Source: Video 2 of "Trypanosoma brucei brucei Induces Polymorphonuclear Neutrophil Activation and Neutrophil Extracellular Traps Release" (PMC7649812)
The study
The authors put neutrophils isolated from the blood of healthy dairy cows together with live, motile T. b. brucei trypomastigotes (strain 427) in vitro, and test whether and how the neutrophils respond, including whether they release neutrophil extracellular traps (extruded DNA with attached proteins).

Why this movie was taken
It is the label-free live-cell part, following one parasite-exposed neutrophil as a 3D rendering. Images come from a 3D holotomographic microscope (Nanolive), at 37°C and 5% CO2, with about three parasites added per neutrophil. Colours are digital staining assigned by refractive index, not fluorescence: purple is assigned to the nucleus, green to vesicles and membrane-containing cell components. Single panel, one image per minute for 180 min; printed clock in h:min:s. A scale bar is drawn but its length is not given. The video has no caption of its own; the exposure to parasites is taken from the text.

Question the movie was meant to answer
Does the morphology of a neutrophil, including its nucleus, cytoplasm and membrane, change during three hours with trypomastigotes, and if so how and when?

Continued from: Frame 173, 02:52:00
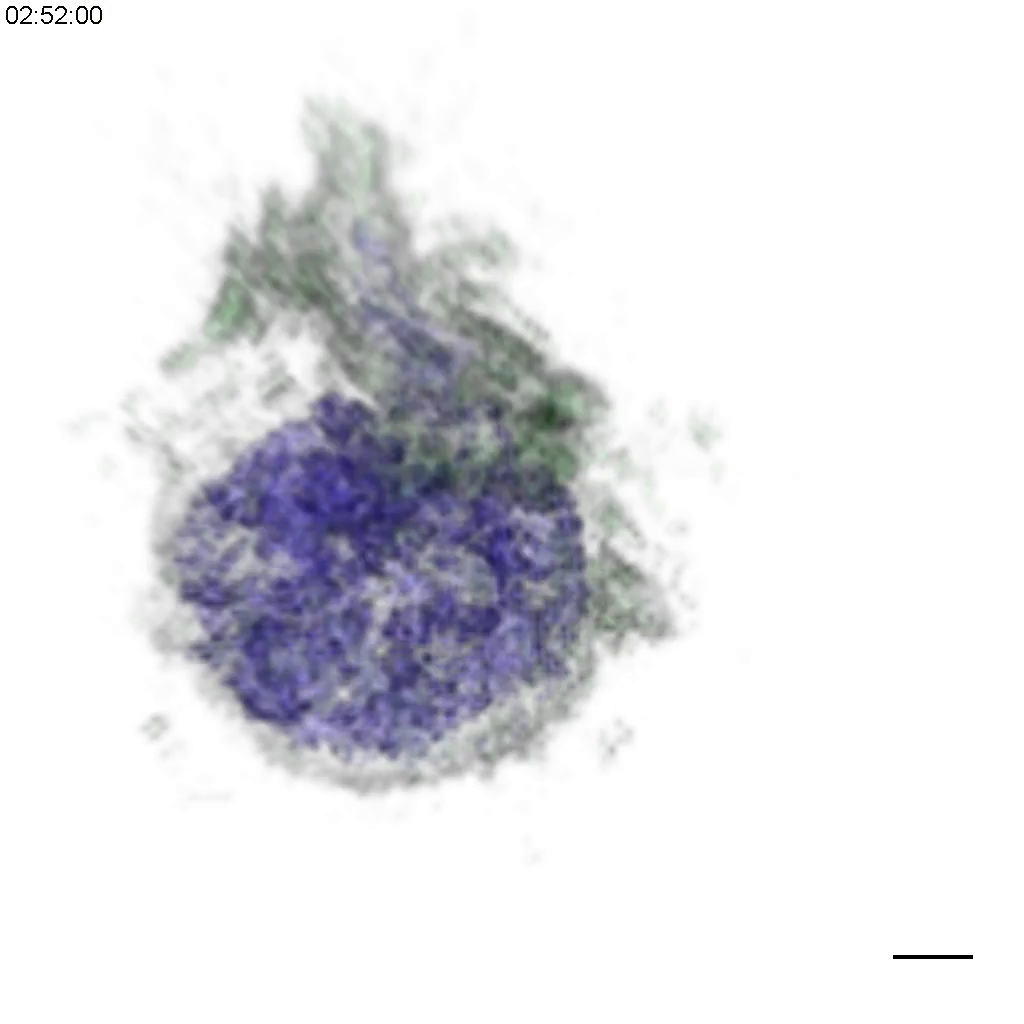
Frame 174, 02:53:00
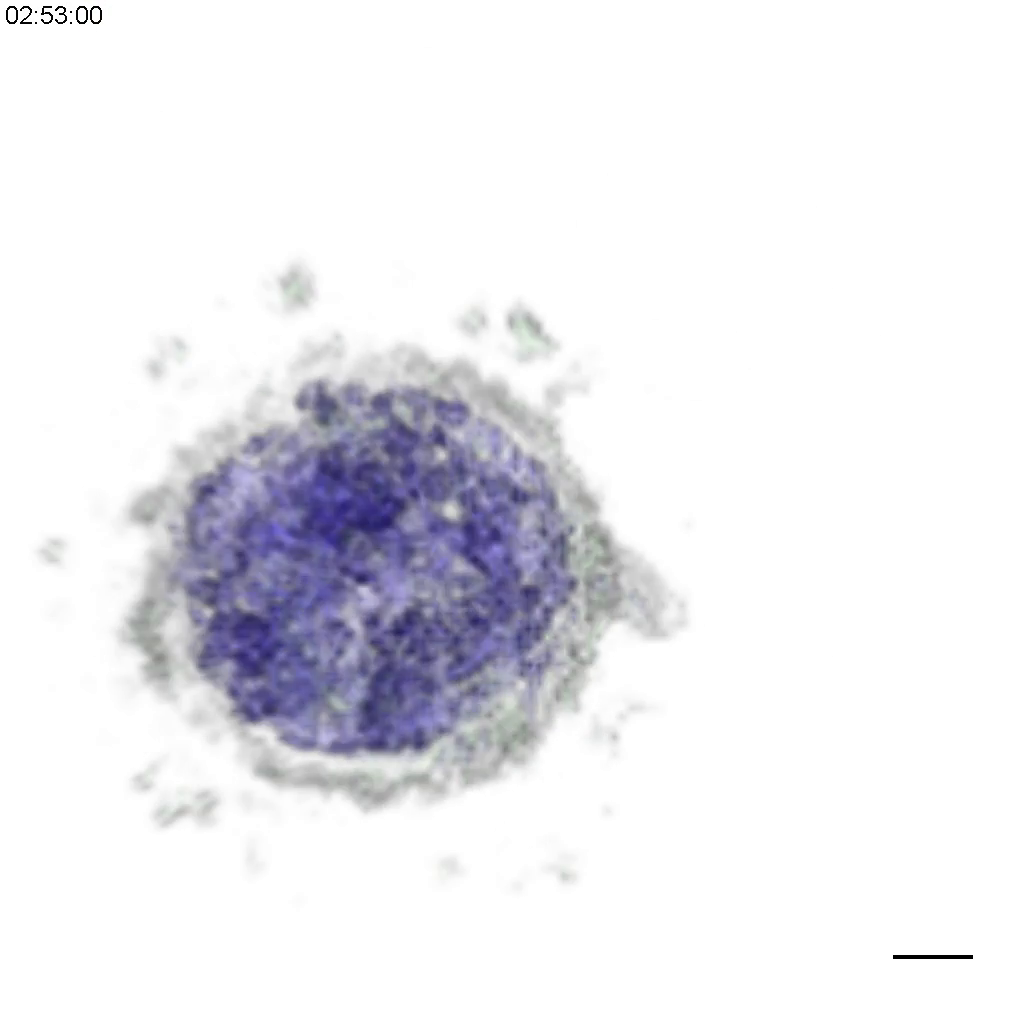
The neutrophil is closed and rounded again, so the plume was probably not an expulsion of its contents. Within one minute the whole plume is gone, including its streaked core, and a continuous membrane-rich rim covers the flank where it stood. A NET is a sticky, tethered DNA mesh that would normally persist, and a rupture of that size should have left debris or a gap. By the test set in the last note, a trypomastigote beating against or over the cell, blurred during acquisition, is the better explanation. SYTOX Green stays excluded in the companion recording, so the encounter did not open the membrane.

The nucleus-assigned mass keeps its size and stays inside the rim, coarse and unlobed, with no visible loss of material. The blunt, membrane-rich projection on the adjacent flank is the body that has sat against this rim since about 154 min, so it is a long-lived bleb, shed vesicle or attached particle rather than a product of the contact. The small surrounding bodies were also present before the plume. The brief contact, if that is what it was, left no lasting capture.

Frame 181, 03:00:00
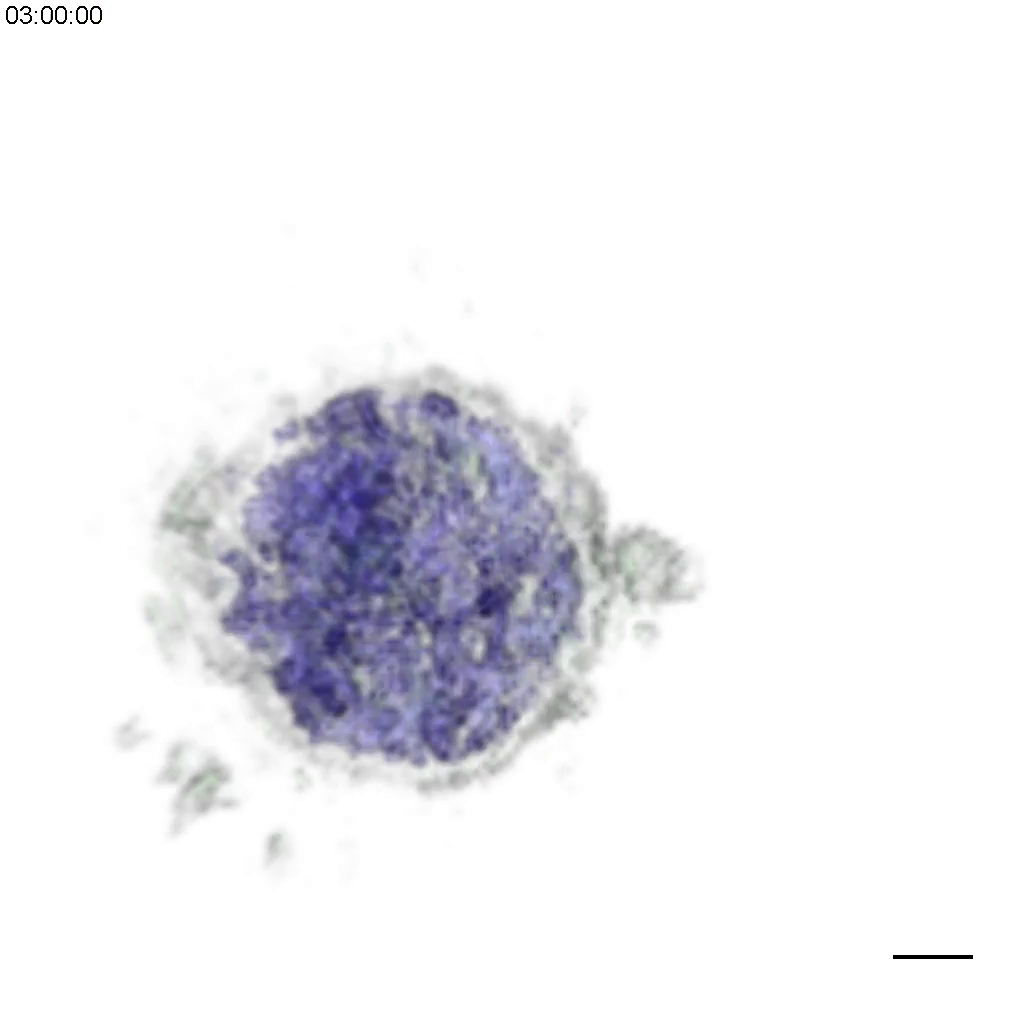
The neutrophil closes the printed recording rounded, unpolarised and enclosed, with no visible NET. The plume does not return and leaves no gap or strands, further favouring a passing parasite. The nucleus-assigned mass stays coarse and unlobed, but mass and footprint have both shrunk by about a third since 149 min, a steady compaction rather than flicker. DRAQ5 in the companion recording stays a compact, segmented ring throughout, so the shrinking mass is granule-rich cytoplasm drawing in, not condensing chromatin. The rim looks patchy by 180 min, but nothing spills through it.

The projection persists for all seven minutes, but at 176 and 178 min a narrow gap separates its head from the rim, before the two meet again. It may be a bleb on a thin neck, a vesicle being shed or an adherent particle. Trypomastigote ends appear at the field edge at 176 min, without contact or response.

This last image leads directly into printed time zero, down to the neighbouring bodies and dense patches. In true order the cell first rounds tightly for about half an hour, then polarises, spreads, and loses its membrane barrier and cytoplasmic density; it never returns to a rounded state in the recording.

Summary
The printed clock is wrapped round: the rounded cell of 149–180 min comes first and leads straight into printed time zero. A companion recording of the same cell, with DNA dyes, confirms this. In true order, the neutrophil begins spherical and intact and draws in by about a third over half an hour. A plume at 172 min lasted one image and carried no DNA dye, so it was probably a parasite. The cell then breaks symmetry (6 min), protrudes repeatedly (7–11 min), sorts its organelles from its nucleus (12–25 min) and spreads into a fan by about 53 min. From about 29 min SYTOX Green begins to enter, reaching half its final level near 78 min and its plateau by about 110 min. Low-index gaps open from 66 min and empty the front by 134 min. The cell ends static, permeable and still lobed. Parasites touch it (104, 116, 141 and 146 min) without being caught.

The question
Yes. Cytoplasm and membrane change strongly: rounded at 0 min, polarised at 34 min, spread with clearing cytoplasm at 88 min, and a cleared shell at 148 min. The nucleus appears to go from unlobed to lobed, but DRAQ5 shows a compact segmented ring from the start, so spreading merely unmasked it. The jump to an unlobed cell at 149 min is an ordering fault, not decondensation. The membrane change is permeabilisation, which this label-free rendering cannot show by itself. No NET is visible. The best reading is slow lytic death with retained nuclear lobes, although an arrested early NETosis is not excluded. Without an unexposed cell, parasites cannot be named as the cause; adhesion, dyes or light could contribute.

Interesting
1. The wrapped order reverses the story: viewed as printed, a lobed cell seems to round up and lose its lobes, mimicking the prelude to NET release. Confidence is very high, because passing parasites match the companion recording at one constant time offset. Original timestamps would explain the fault.

2. The membrane leaks before the chromatin expands. In stimulated human neutrophils chromatin swells to fill the cell, which rounds up before rupture (PMC6138659). Here SYTOX marks a lobed ring of unchanged extent until about 89 min, in a spread cell. Permeabilisation is certain; absence of later decondensation is less so, because the dye signal then saturates. Lamin B1, citrullinated histone and membrane-pore inhibitors, with unexposed controls, could test the death pathway.

3. Neutrophils in the same field respond unequally: this one and a second, much later, become clearly SYTOX-positive inside the field, while several others stay negative despite nearby parasites. Failed capture by this cell mostly follows its leak, so it need not mean parasite evasion. Contact histories for many cells, with motile and immobilised parasites imaged faster, could show whether contact predicts death. Confidence is low from one field.

